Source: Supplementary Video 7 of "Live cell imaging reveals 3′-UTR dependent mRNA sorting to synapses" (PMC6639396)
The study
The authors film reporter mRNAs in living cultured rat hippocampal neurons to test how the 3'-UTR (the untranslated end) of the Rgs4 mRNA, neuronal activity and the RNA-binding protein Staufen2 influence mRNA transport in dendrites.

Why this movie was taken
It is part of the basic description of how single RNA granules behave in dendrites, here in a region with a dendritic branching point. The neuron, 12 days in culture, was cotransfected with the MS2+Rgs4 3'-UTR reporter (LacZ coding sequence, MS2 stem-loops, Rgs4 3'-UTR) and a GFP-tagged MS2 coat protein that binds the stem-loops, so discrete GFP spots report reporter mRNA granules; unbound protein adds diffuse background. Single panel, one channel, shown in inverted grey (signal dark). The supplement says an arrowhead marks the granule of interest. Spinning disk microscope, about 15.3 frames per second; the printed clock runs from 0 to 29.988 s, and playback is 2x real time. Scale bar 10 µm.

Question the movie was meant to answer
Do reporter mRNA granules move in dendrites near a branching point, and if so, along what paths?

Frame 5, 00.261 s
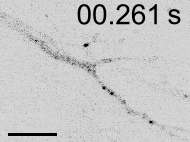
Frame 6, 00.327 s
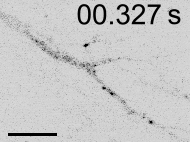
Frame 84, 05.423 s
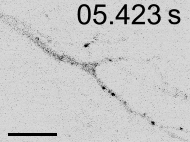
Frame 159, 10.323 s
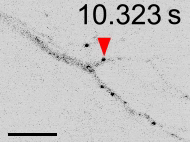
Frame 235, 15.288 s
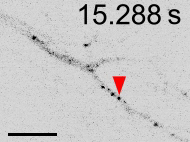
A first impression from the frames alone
The marked granule may have arrived along a hidden, out-of-focus neurite rather than along the visible thin branch. A blurred spot lies between the two daughters, clearly off both shafts, at about 7.7 s. At about 8.6 s it is about 3 µm nearer the fork, still roughly 2 µm away from the thin branch. Extending this path by about 5 µm leads close to where the marked granule appears, sharp and bright, at about 10.26 s. The implied speeds, roughly 3 to 4 µm/s, are similar to other runs here. Faint signal lies along the same line in other samples (about 5.9, 22.2 and 24.8 s), and the line points toward the distal faint process that the notes called the onward curve of the thin branch. This would explain the sudden compact signal as a granule rising into focus. It would also mean that the faint inward run in Note 6 (5.4 to 8.8 s) was assigned to the wrong process and was perhaps the same granule. The route would then start in an unseen branch or crossing neurite, with the thin branch used only near the fork. The spot is not resolved in the 9.4 s sample, so the link is inferred.

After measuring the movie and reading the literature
Marked RNA granule arrives by a dim branch
In this one movie, the RNA granule that the authors mark at a dendrite fork did not come along the visible thin branch: for about five seconds beforehand it can be followed, faint and blurred, along a barely visible process that meets the thin branch about 4 µm outside the fork.

The movie is the paper's example of an RNA granule travelling between dendritic segments at a fork. The arrowhead first appears at frame 155, over a compact granule on the thin branch just outside the fork. The first reader suspected it had come from elsewhere. For this one granule, in one cell, that is right.

What cannot be tested comes first. One focal plane without a fill cannot prove that the dim process joins this dendrite, and faint processes lie across or beside dendrites elsewhere in this paper.

What is seen: averaging reveals a dim process running from the lower right to the thin branch about 4 µm outside the fork. A kymograph along it holds one unbroken line, frames 76 to 144. The spot moves inward at 3.7 µm/s, scoring 15 against about 2 for the best outward line. Peaks then step from (116,65) at frame 142 through (112,60) to (106,59) at frame 154. Nothing travels inward along the outer thin branch at the right time: 0.9, against nearly 6 for a real, fainter run. Nothing emerges on the far side, although a faint line continues there: apertures stay within their reference range, while on the track the same aperture reads 12 to 18.

Two results go against the reader or me. The faint thin-branch run is a second granule, visible at the same time. And the marked granule does not simply rise into focus: its signal falls from 750 to 183 at the junction before climbing to 1125. The link is therefore weakest exactly where it matters, and rests on position and timing. A first line test beyond the shaft was also slightly raised.

A fainter inward run in the dim process (0 of 300 shuffles as strong) precedes a granule that leaves the junction at frame 38-40. This is one probable repeat, with its last 11 pixels not followed. None of the five other movies opened centres on such a fork, so there is no independent replicate.

The paper cites this movie for movement between segments at branch points, without the dim branch or the arrival route; its figures and supplementary legends show nothing of this fork. The speed is ordinary for it. My searches found no paper describing such a route. The result corrects the starting point of one example and leaves the paper's conclusion standing. The cause of the brightness change is untested; a z-stack with a membrane or volume fill would settle the anatomy.

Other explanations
(a) The granule came down the visible thin branch. Against: score 0.9 there, where a fainter real run scores 5.8-5.9. About 2%.
(b) Crossing neurite: the spot fades or passes under, and a different granule appears by chance. For: a faint vertical line meets the same place, the spot is weakest there, and a line score on the vertical path was mildly raised (1.44 against a mean of 0.65, sd 0.48; 1.78 on a slanted path). Against: aperture signal beyond the shaft stays in the reference range, and peaks step into the thin branch without a pause. About 5%.
(c) The blurred spot and the thin-branch run are one granule. Refuted: visible together.
(d) Noise, compression or arrow overlay. Against: about 70 consecutive frames before any arrow; no repeated frames. Under 1%.
(e) Brightening partly from fusion with a resting spot. Not excluded, about 25%; it leaves the route unchanged.

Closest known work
Nearest, opened: PMC6639396 (source). Same movie and same claim of movement between segments at a branch point. Left as new: only the marked granule's route before marking, through a dim third process.
PMC9804286 (passages read): β-actin mRNA in hippocampal neurons; directed runs 1.04 µm/s in dendrites, 0.2-0.6 µm/s in axons; docking at potential axon branch sites, not passage through a dendritic junction. Gives no support for calling the dim process an axon.
PMC10946522 (opened; no match for branch, junction, focal): dendritic β-actin and Arc mRNP statistics.
PMC13739103 (passages read): RNA granules in brain tissue; nothing on branch passage in what I read.
PMC5563073 (abstract only): RNA granules dock at axon branch sites and invade branches.
PMC5201421 (abstract only): sushi-belt model on branched morphologies.

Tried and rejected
An apparent inward line at frames 275-296 on the hidden path overlaps the red arrowhead and was masked. The off-shaft measure in other movies was dominated by arrowheads and discarded. The distal loop as source of the frame 38-60 granule was not supported: a run there at frames 20-42 stops about 25 px in. A line test beyond the shaft was mildly raised, so I repeated it with apertures, which found nothing. A steady rise into focus was rejected by photometry.

